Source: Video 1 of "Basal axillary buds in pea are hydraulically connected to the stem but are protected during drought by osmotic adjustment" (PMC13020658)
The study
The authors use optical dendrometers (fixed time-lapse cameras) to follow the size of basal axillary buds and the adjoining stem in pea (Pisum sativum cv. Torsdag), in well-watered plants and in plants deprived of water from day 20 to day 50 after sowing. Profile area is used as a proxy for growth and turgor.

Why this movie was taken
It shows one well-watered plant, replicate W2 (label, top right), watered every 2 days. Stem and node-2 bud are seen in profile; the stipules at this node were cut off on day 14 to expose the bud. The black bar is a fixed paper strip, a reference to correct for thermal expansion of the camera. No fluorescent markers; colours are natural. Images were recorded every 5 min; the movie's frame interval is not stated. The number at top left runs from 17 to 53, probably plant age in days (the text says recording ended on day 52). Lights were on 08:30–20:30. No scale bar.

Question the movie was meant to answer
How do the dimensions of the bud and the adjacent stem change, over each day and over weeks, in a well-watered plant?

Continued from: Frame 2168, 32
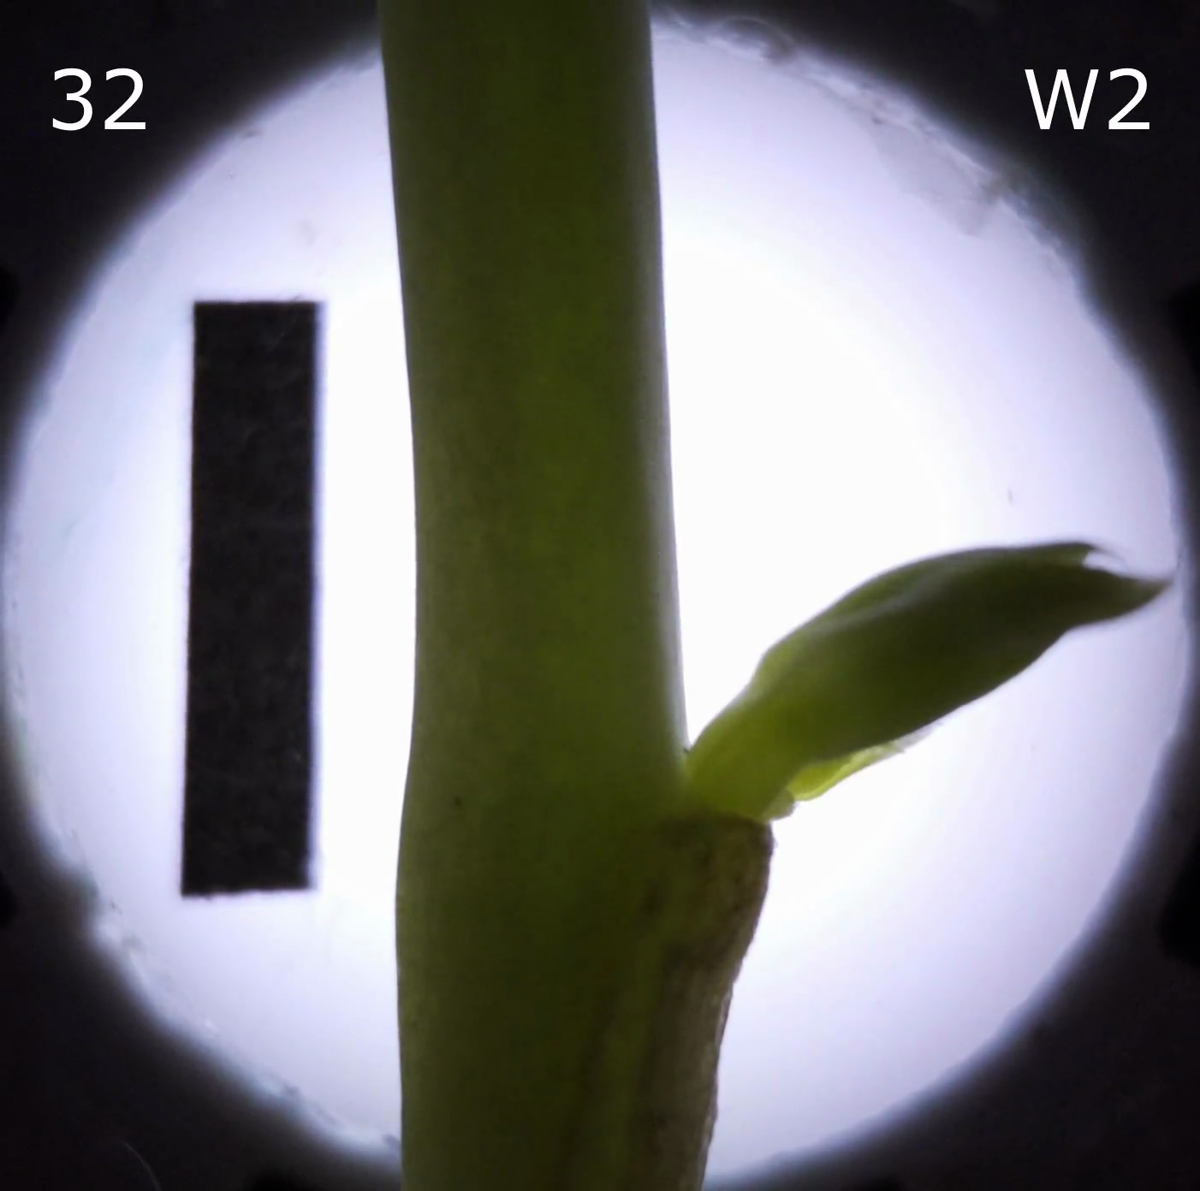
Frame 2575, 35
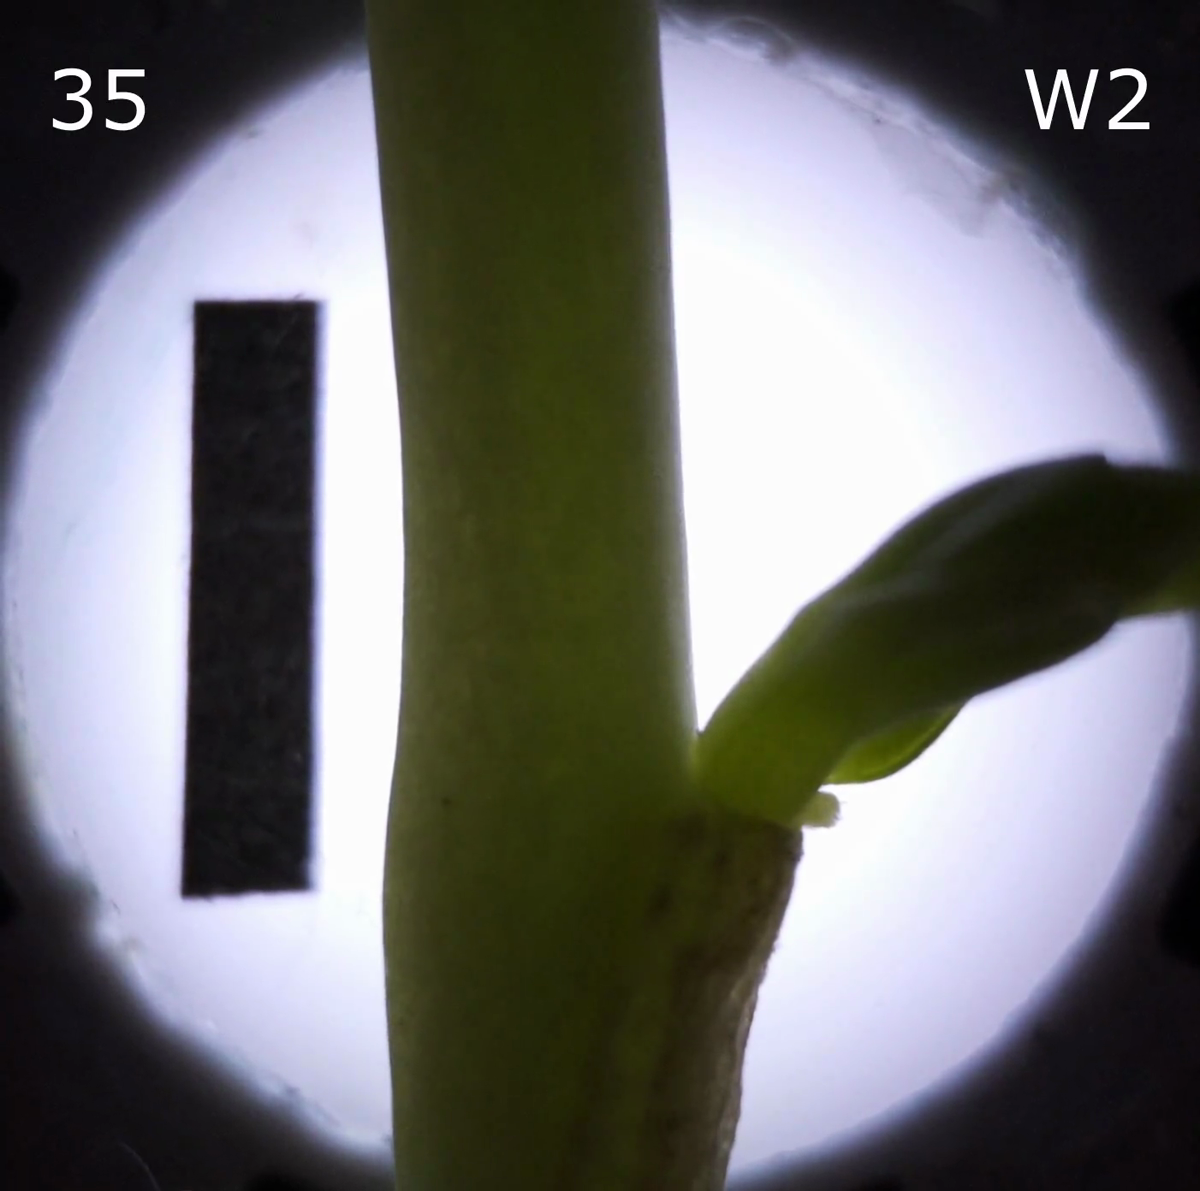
The bud's outgrowth has accelerated into what looks like an early lateral branch. It changed little through the light period of day 33, then enlarged quickly from day 34, when its tip grew out of view. Full length and profile area can no longer be measured, but the visible body and the neck joining it to the stem each thickened by roughly a quarter to a third. This continuing gain favours wall yielding and probably cell division over simple refilling. A thicker neck probably holds more developing vascular tissue, able to carry more water and sugar, though the vessels are not visible. The darker leaf mass suggests thicker, overlapping, greener leaves.

Beneath it, a smooth-edged lobe, probably a stipule or young leaf, is spreading away. The pale stub at the base is separate, perhaps a scale leaf or accessory bud, so my single "toothed bract" was probably two structures.

The stem widened by about another 9% beside an unchanged strip, so radial growth continues alongside the branch, without visible water shortage.

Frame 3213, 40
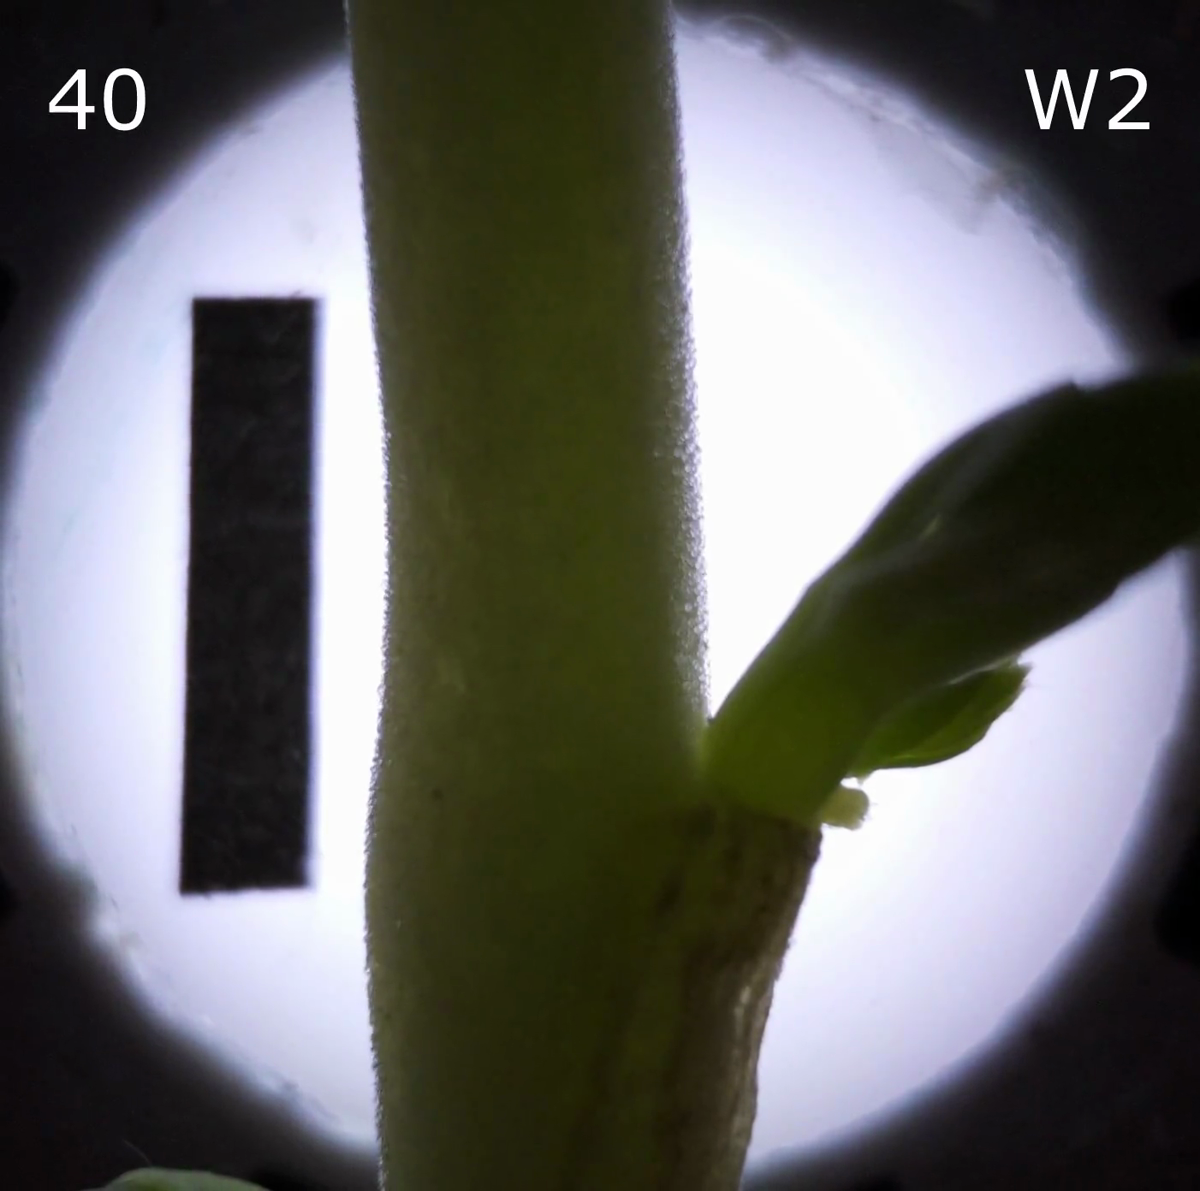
The branch keeps growing while its base bends upward, as a lateral shoot righting itself against gravity would. Its upper outline rises by about six degrees, nearly all of it by day 38, while base-to-shoulder length gains only about 6% and the neck thickens about 10%. Faster growth on the neck's lower side, probably auxin-driven, could produce this bend. The tip remains out of view, so slow basal growth does not show that the whole branch has slowed.

The lobe beneath enlarges and separates from the branch, exposing a toothed tip from about day 38. This makes a stipule the better reading, although the branch's lifting accounts for some of the exposure.

The stem widens by about 11% beside an unchanged strip, consistent with continued cambial growth and cell enlargement in a well-watered plant. Its daily shrinkage in the light and refilling at night continue on top of this growth.

Water droplets bead the stem for an hour or a few early in the light period, faintly on day 36 and heavily on days 39 and 40, drying between episodes while the branch stays dry. Their timing soon after lights-on favours condensation of humid, warming air on a stem still cool from the night; spray is possible.

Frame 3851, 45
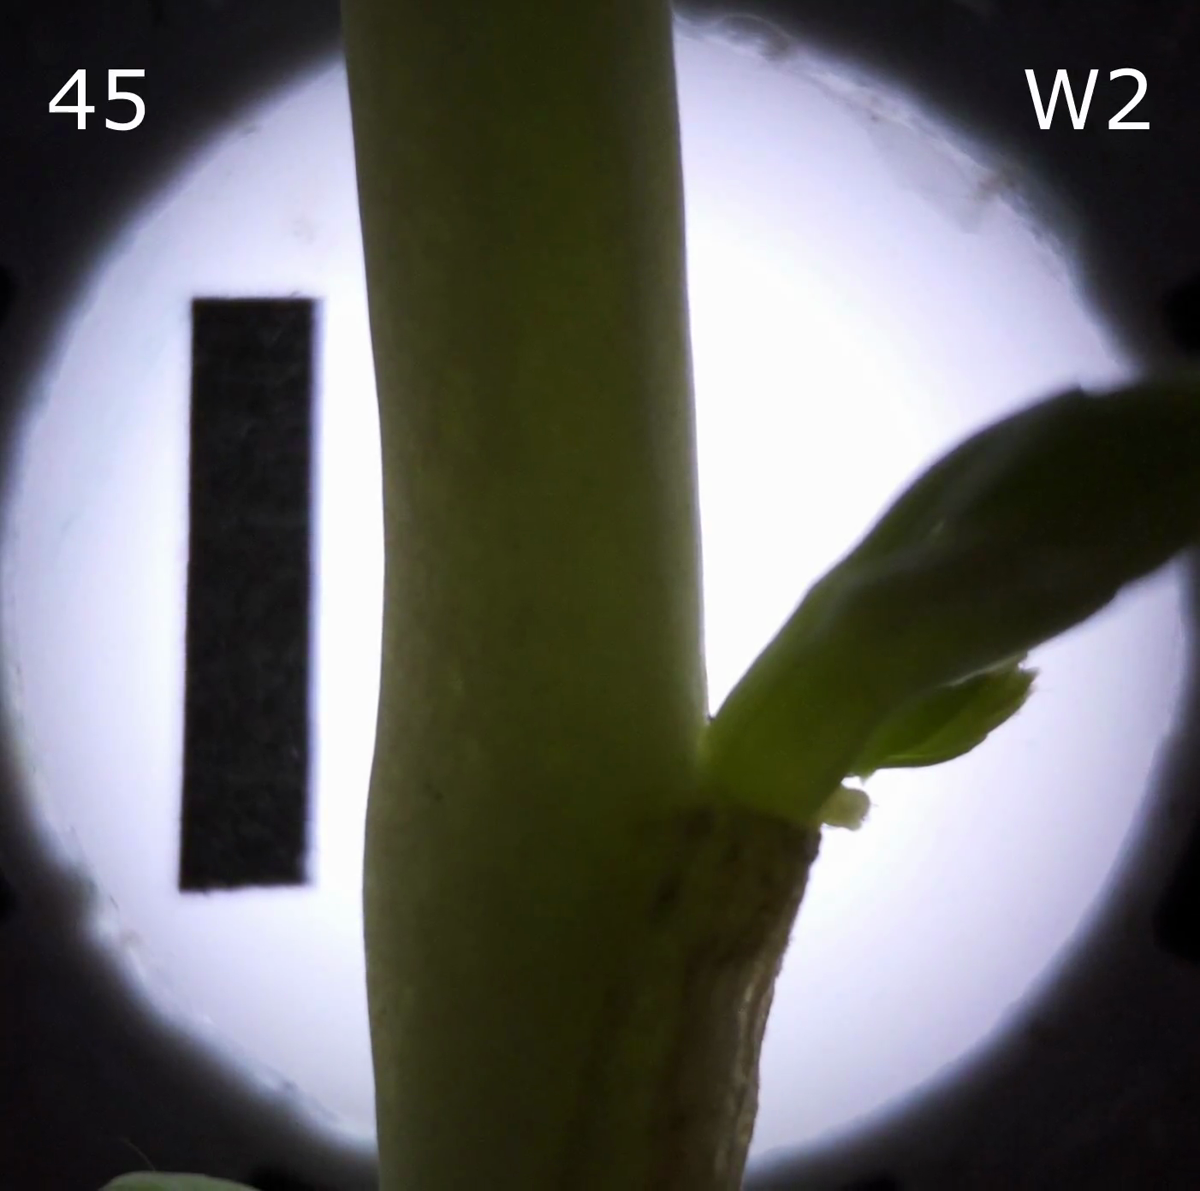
The branch base and stem have nearly stopped enlarging, after days of rapid thickening. The stem gains only about 2.5% in width, versus 11% in the previous interval, and all of that comes before about day 43; the branch's base-to-shoulder length changes by about 1%, near the measurement limit. The branch's upward bending has also stopped, and the stipule's toothed tip extends only slightly. The organs keep their full, smooth outlines, so water shortage is an unlikely cause. The basal cells are probably maturing, their walls stiffening and yielding less to turgor, while growth may continue in the unseen tip. Competition from flowers or pods is possible but not shown.

The beading on the stem recurs early in the light on days 41, 42 and 43, as larger, rounded drops on day 43, and dries each time within a few hours; none is resolved on day 44. Condensation in humid air is likely, though spray remains possible; the branch stays dry throughout, perhaps because its surface is warmer or sheltered. The small nightly refilling of the stem continues.

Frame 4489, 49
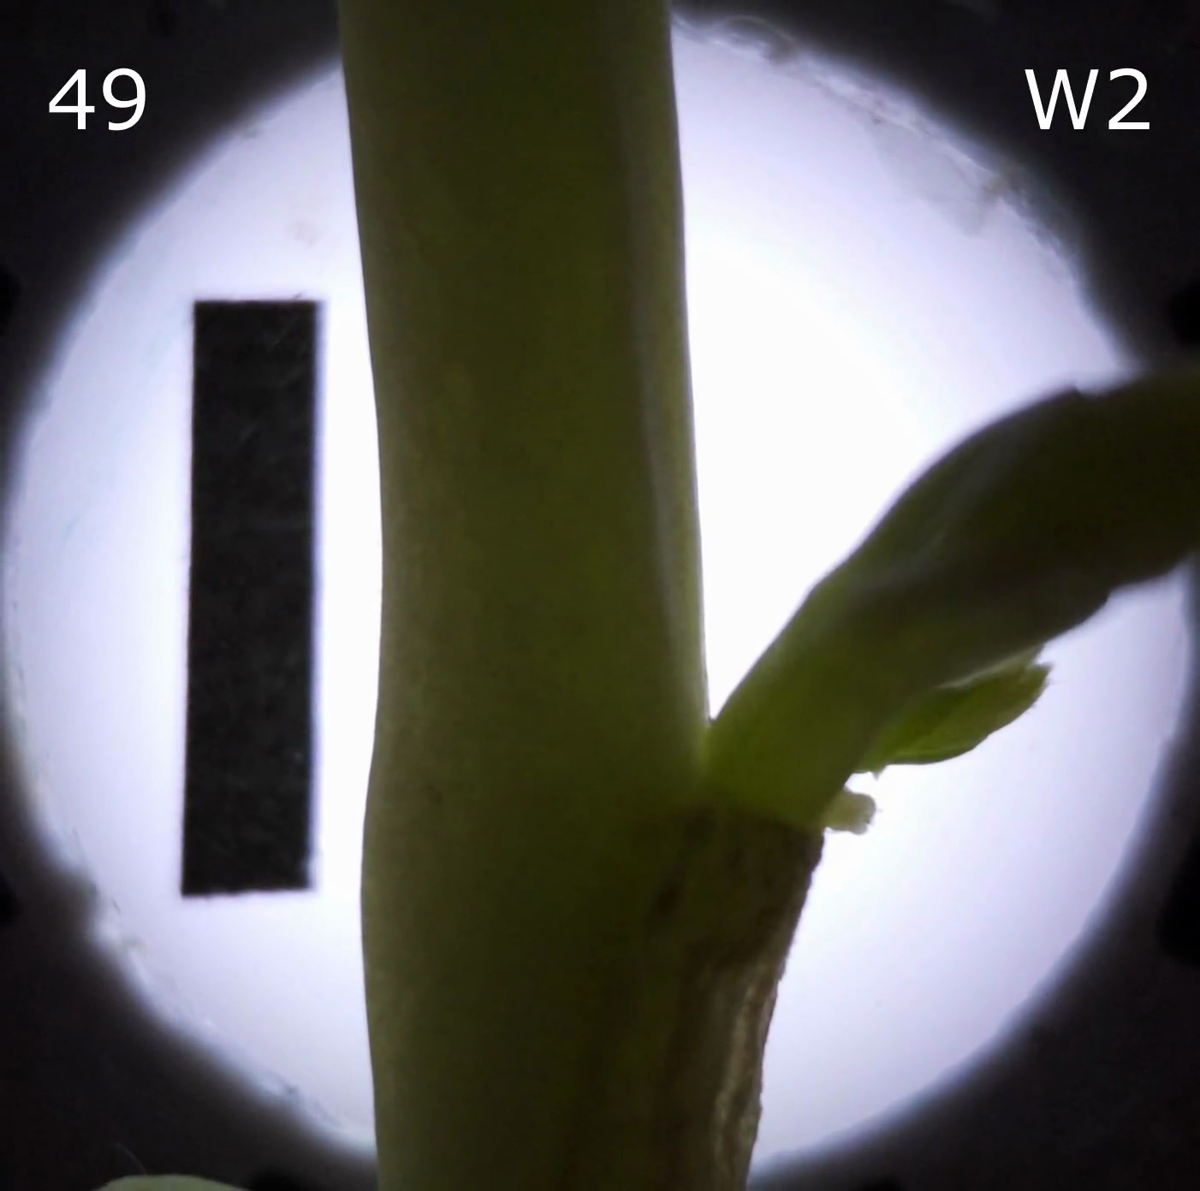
The branch base and stem remain at a growth plateau, but they now lose a little water every second afternoon. On days 45, 47 and 49 the stem narrows by about 1% and the branch's upper outline sags by about 2% of its height, and both recover within hours, starting while the lights are still on. That spacing matches the two-day watering schedule, so the plant is probably drawing its soil dry by the end of each cycle and refilling when watered; no watering is visible. The large leaf area of a grown plant would make this more likely. Between these dips the ordinary daily rhythm continues, the stem being a fraction of a percent fuller at night.

The net size hardly changes: over about four days the stem gained under 1% at its fullest, and the neck's thickness and upward angle are almost unchanged. Slow cell maturation and wall stiffening probably explain this lasting pause, since turgor returns fully after each dip without renewed growth. Growth in the hidden tip cannot be judged.

The stipule advances slightly, which residual leaf expansion or slight reorientation could explain. A lengthwise ridge on the branch-facing side of the stem becomes more distinct and stays so when the stem is full, so strengthening tissue or slight twisting explains it better than water loss.

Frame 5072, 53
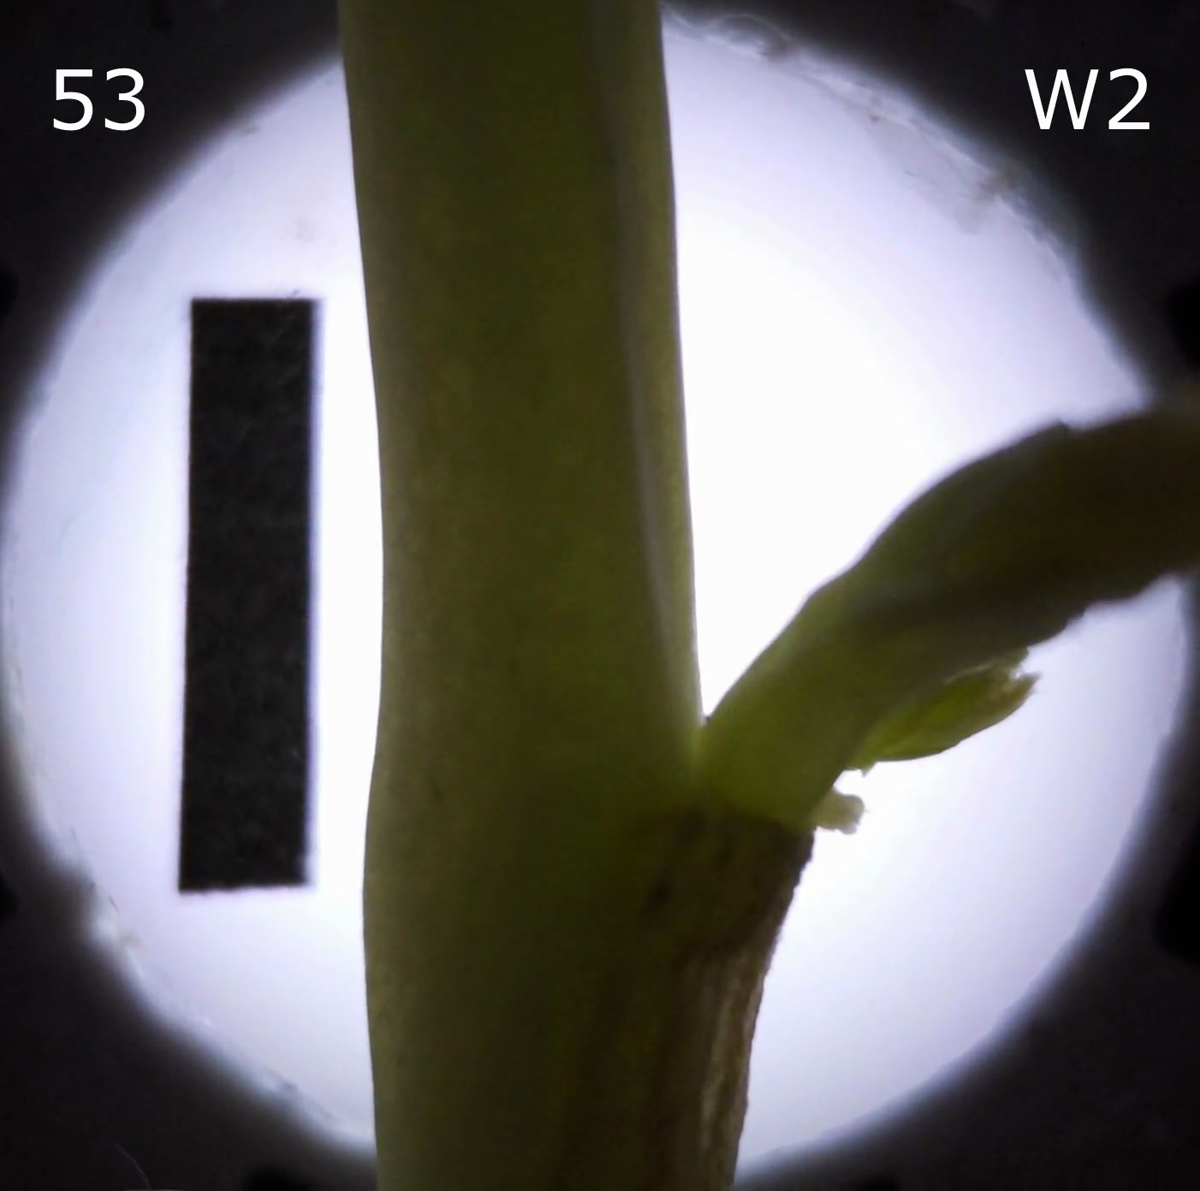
The branch and stem lose turgor through the light period of day 53, then partly regain it. The growth plateau holds until that morning. By late afternoon the stem has narrowed by about 3.5%, the visible branch has sagged by four to five degrees and lost more than a tenth of its height, and the stipule's tip curls and draws in, while the paper strip does not shrink. Around lights-off the trend reverses, and by the end about a third or more of the loss is recovered, leaving the stem some 2–3% narrower than in the morning. Simultaneous shrinkage and refilling across organs fit a change in water content rather than growth or rotation.

The timing looks like a deeper version of the afternoon dips seen on days 45, 47 and 49: transpiration outruns a drying soil, and closing stomata let the tissues refill. Unlike then, recovery waits for darkness, so a missed or late watering is probable. The partial refilling makes cutting of the plant at harvest less likely, though water moving between organs could mimic it.

The branch, with softer leafy tissue and thinner walls, probably has more stretchable water storage; the older stem's fibres and lignified xylem resist collapse. Droplets wet the stem early in the light on days 50, 51 and 52 and dried afterwards, so they are surface water, probably condensation.

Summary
A pea axillary bud is a miniature shoot whose release depends on hormones, sugar and water. Turgor stretches its walls, and wall yielding with cell division makes the gain permanent. Here the node-2 bud lengthened by about 45% between days 17 and 21, in bursts on day 17 and late on day 20, then nearly stopped around day 23. It resumed late on day 23, in evening steps, and by day 32 was about two and a half times its day-17 length. From day 34 it grew out of view as a probable lateral branch, whose base bent upward until day 38.

The stem barely changed until about day 23, then thickened by some 40–45% by day 43–45, probably through cambial growth and cell enlargement. Stem and branch base then plateaued, probably as cells matured. On days 45, 47 and 49 both dipped slightly in the afternoon and recovered. On day 53 the stem lost about 3.5% of its width and the branch more than a tenth of its height, and both partly recovered after lights-off. Hormones, sugars, cell divisions and water potential were not visible.

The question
Over weeks, the well-watered bud grows in steps (frames at clock 17, 23 and 32) into a probable branch, while the stem thickens mainly between days 23 and 43 (23, 32, 45). Both then hold their size until the late shrinkage (45, 53). The paper strip keeps its size over weeks, so camera expansion is not the cause. After day 34 the branch tip is out of view, so its total size and later growth are unknown.

Over each day, the stem is narrowest in the light and fullest at night. The swing is about half a percent, nearer 1% after allowing for the strip, which appears slightly wider by day. The frames carry no clock hours, but the strip's daily warming shows which half is lit. The bud's reversible rhythm is too small to separate from growth, but its growth has one: between days 18 and 27 about two thirds of its lengthening fell in the last hours of light and first hours of dark. This is one plant.

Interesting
1. The bud grew in late-day bursts with flat spells between. Three well-watered siblings also made a large step on day 17 or overnight into day 18, so a shared cue, such as watering or conditions in the chamber, may set the timing; the day-20 step was not obvious in them. Turgor rising as transpiration falls is a likely driver, as in trees that grow mainly at night (PMC8457160), but a guess here. Test: shift watering and light times separately and see which one the bursts follow, with sucrose and cytokinin measured before and after.

2. The stem began thickening near the bud's second growth phase, and stem and branch base plateaued at similar times. The branch could promote cambial activity, perhaps through exported auxin, or both could follow whole-plant development. The timing is fairly sure, the causal link weak. Test: remove the bud on day 26 and compare stem sections and width.

3. Even a plant watered every two days showed afternoon water loss at two-day spacing, then a much larger loss on day 53. A grown plant probably nearly empties its pot between waterings, and the last one may have been late. Another well-watered plant shrank less on day 53, and one hardly at all. Softer branch tissue shrank more than the lignified stem. Test: check the watering log and weigh pots, and measure water potential through one two-day cycle.

